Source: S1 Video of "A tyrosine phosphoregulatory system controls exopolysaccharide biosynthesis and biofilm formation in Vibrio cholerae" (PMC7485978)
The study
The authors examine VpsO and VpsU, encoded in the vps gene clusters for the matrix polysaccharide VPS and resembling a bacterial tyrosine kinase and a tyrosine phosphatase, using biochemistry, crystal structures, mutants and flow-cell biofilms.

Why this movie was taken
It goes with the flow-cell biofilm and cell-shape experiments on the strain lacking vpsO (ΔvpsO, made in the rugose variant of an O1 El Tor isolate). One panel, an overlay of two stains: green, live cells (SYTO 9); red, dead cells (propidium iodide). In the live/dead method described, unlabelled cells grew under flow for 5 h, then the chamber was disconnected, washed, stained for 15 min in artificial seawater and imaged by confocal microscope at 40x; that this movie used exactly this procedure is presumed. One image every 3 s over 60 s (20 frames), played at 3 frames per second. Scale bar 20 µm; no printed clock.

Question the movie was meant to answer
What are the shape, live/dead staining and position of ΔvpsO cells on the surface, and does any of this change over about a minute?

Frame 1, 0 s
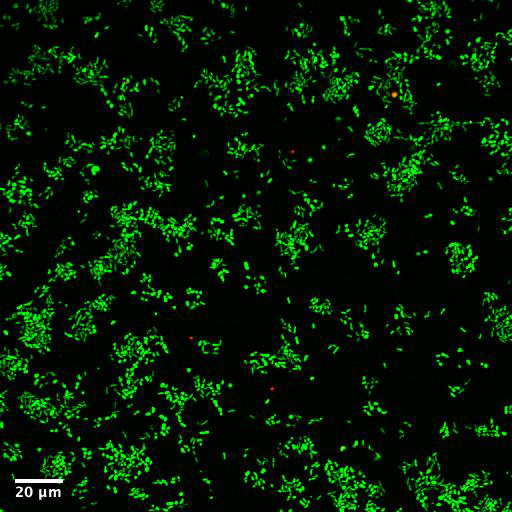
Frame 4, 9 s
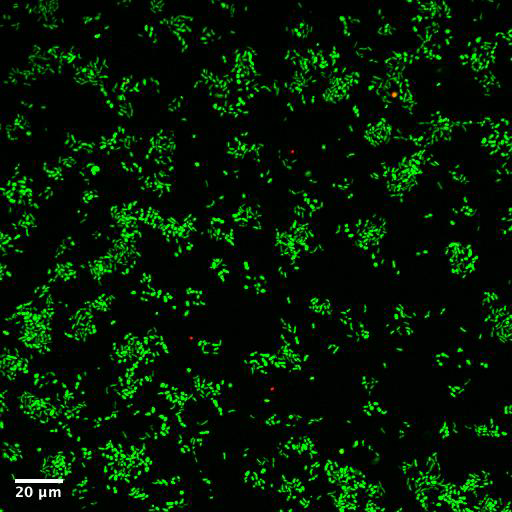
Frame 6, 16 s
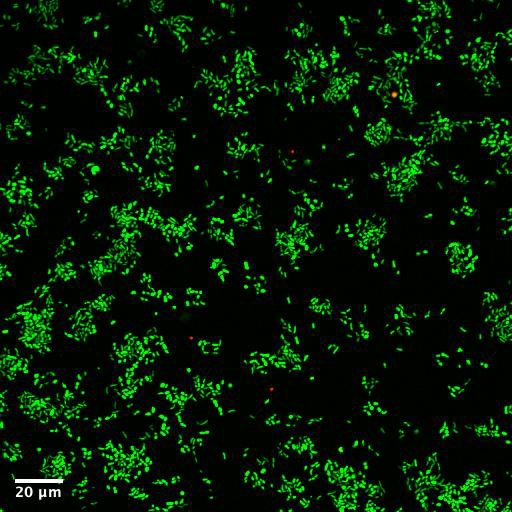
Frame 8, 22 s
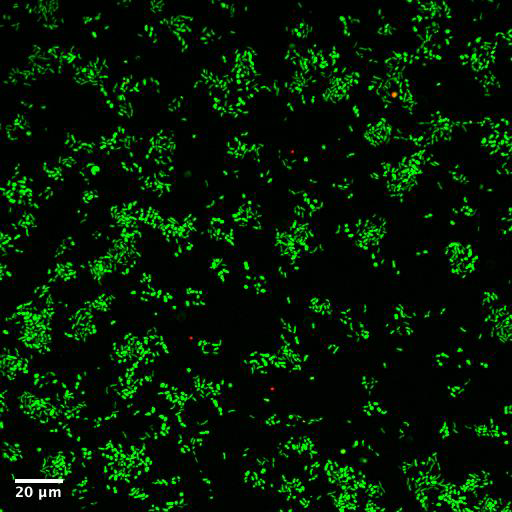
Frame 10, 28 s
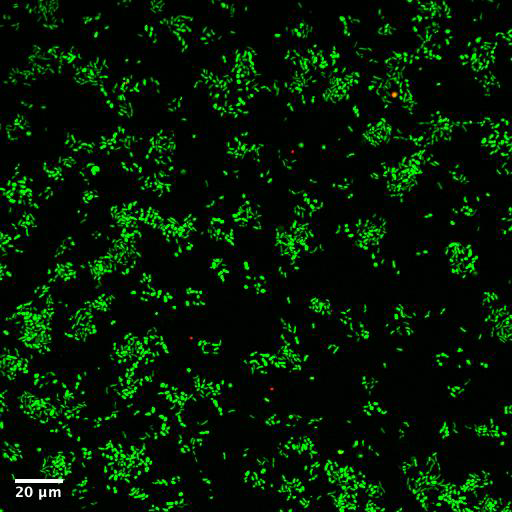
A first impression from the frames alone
A ΔvpsO rod swivels for the whole minute around one fixed off-centre contact. Seen: the rod reorients at nearly every 3 s step, often by 30–80°, and passes to the opposite side of its pivot at 47–51 s. A point about 0.6 µm from the cell centre stays within about 0.2 µm. Nearby attached rods keep their orientation. Inference: one small contact near a pole holds the cell while leaving rotation almost free, an attachment state distinct from both the flat, locked rods and the loose cells. A pilus, the flagellum or a remnant of matrix could be the anchor. Whether the swivelling is thermal or driven by a motor cannot be told at 3 s sampling.

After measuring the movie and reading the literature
A few attached cholera cells swivel on one point
In one film, 2 of 228 clearly resolved, isolated, rod-shaped Vibrio cholerae cells swung for a whole minute about a nearly fixed off-centre spot, as if held by one short tether.

What cannot be tested comes first: there is no parent, pilus-mutant or motor-mutant movie and no fast imaging, so the anchor, the drive and any link to VpsO are open.

What is seen is firm. One SYTO 9-positive rod below the lowest dead cell reorients by a median of 40° every 3 s for the full minute, while a point 0.58 µm from its centre stays within 0.077 µm rms. Shuffled angles never do better than 0.31 µm. Synthetic caged rods turning about their own centre give 0.35-0.51 µm; synthetic hinged rods give about 0.02 µm. So the real contact is a hinge with some slack. Brightness and size are steady, the field does not drift, and the body crosses its pivot at 47-51 s. The reader's description holds, though four steps are small.

A count of 228 well-resolved isolated rods finds two swivellers, this one and one at top left with a looser pivot 0.88 µm off-centre. The other 226 do not swivel. Rods inside clusters were not counted. Round cells also move, as the authors report, but are too round for a hinge test.

One small off-centre contact is the simplest reading. The turning is probably thermal. Simulated free rotational diffusion reproduces step size and angular spread in both rods, with constants in or near the range I estimate from drag. Steady driving at 3 rad/s, the published mean for lying tethered cells, gives steps larger than seen unless the motor reverses tens of times per second, which would mimic the first rod. I first read the clustering of angles as a restrained hinge; the same simulation shows that free diffusion clusters as much, so I drop that.

The paper captions the movie as rounded live cells detaching, and its text discusses rounding and detachment. Fig 9, Fig 10, S6 Fig, S4 Table and S5 Table show spacing, biomass, still images and strains, and no swivelling rods. In the wider literature, V. cholerae circling a fixed MSHA-pilus contact, polar or part-way along the body, is a described landing phase. What is left as new is small: two rods in a matrix-polysaccharide mutant, hours after seeding, swivelling for a minute without evident drive. They may simply be recently landed cells in that known phase. Neither lets go within the minute, and both are rods while the reported detachment is of rounded cells, so a step towards detachment is speculation.

I rate it a real, ordinary instance of single-point tethering. Fast imaging with labelled pili, and counting swivellers in the rugose parent and Δvps-IΔvps-II, would decide the rest.

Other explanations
(1) Motor-driven tethered rotation (about 25%). For: documented in wild-type V. cholerae, and rapid reversals mimic rod 1. Against: no net sense (10 of 19 positive for rod 1, 7 of 19 for rod 2), steps too small for 3 rad/s. (2) Residual flow turning a hinged rod (under 10%). For: loose cells move through the field. Against: the stated method disconnects flow (presumed for this movie), the two mean directions differ (about 176° and 288°), and a steady flow would align a rod. Local eddies untested. (3) Caged rod without contact (under 5%): a check controls give pivots 0.35 µm or looser. (4) Two cells exchanging, or codec artefact (under 3%): constant size and brightness, stable neighbours. (5) Two contacts alternating or a slowly creeping contact (about 10%): for, pivot scatter exceeds the synthetic floor, especially rod 2; against, one point fits rod 1 in both halves. (6) Tether to the dead cell (under 2%): it lies about 5 µm from the pivot.

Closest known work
PMC8282333 (opened): nearest. Wild-type V. cholerae in a 'tethered state' circles a fixed attachment point made by an MSHA pilus, at a pole, 1/2 or 1/3 of the body, with reversals; mean 3.0 rad/s lying, 8.5 standing. Same: species, fixed point, off-centre contact, rotation. Different: newly landing cells in viscous medium, seconds long, labelled pili, driven. Left as new: 2 of 228 rods in a ΔvpsO population on the surface after hours, each swivelling for the full 60 s, with statistics that free diffusion can explain. PMC7096442 (opened) and PMC4624765 (opened): MSHA-dependent attachment, orbiting and roaming; no pivoting in the passages read. PMC5491521 (opened): thermal confined motion of adhering cocci on several reversible tethers, tens of nanometres; same physics, no hinged rod. PMC7959563 (abstract only): adhesion strength from fluctuations of single attached microbes.

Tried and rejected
Drift (≤0.06 px), focus/size change (intensity CV 5%), shuffled-angle null, half-movie refits. Synthetic hinged and caged rods. Sector-limited or stiff hinge: rejected, free diffusion gives equal clustering. Persistent rotation: not found, but 3 s aliasing limits this. Correlation of orientation across one frame is weak for rod 1 frames 1-16 alone (p=0.058) and clear for the whole trace (p=0.0008) and rod 2 (0 of 5000). Round movers at (y449,x341), (y492,x181), (y155,x290): too round for a pivot. Low-aspect, small objects with apparent 10-13° steps: treated as pixel noise. The census was not tested with injected synthetic rods, and covers isolated cells present in at least 18 frames; clustered rods were not counted.

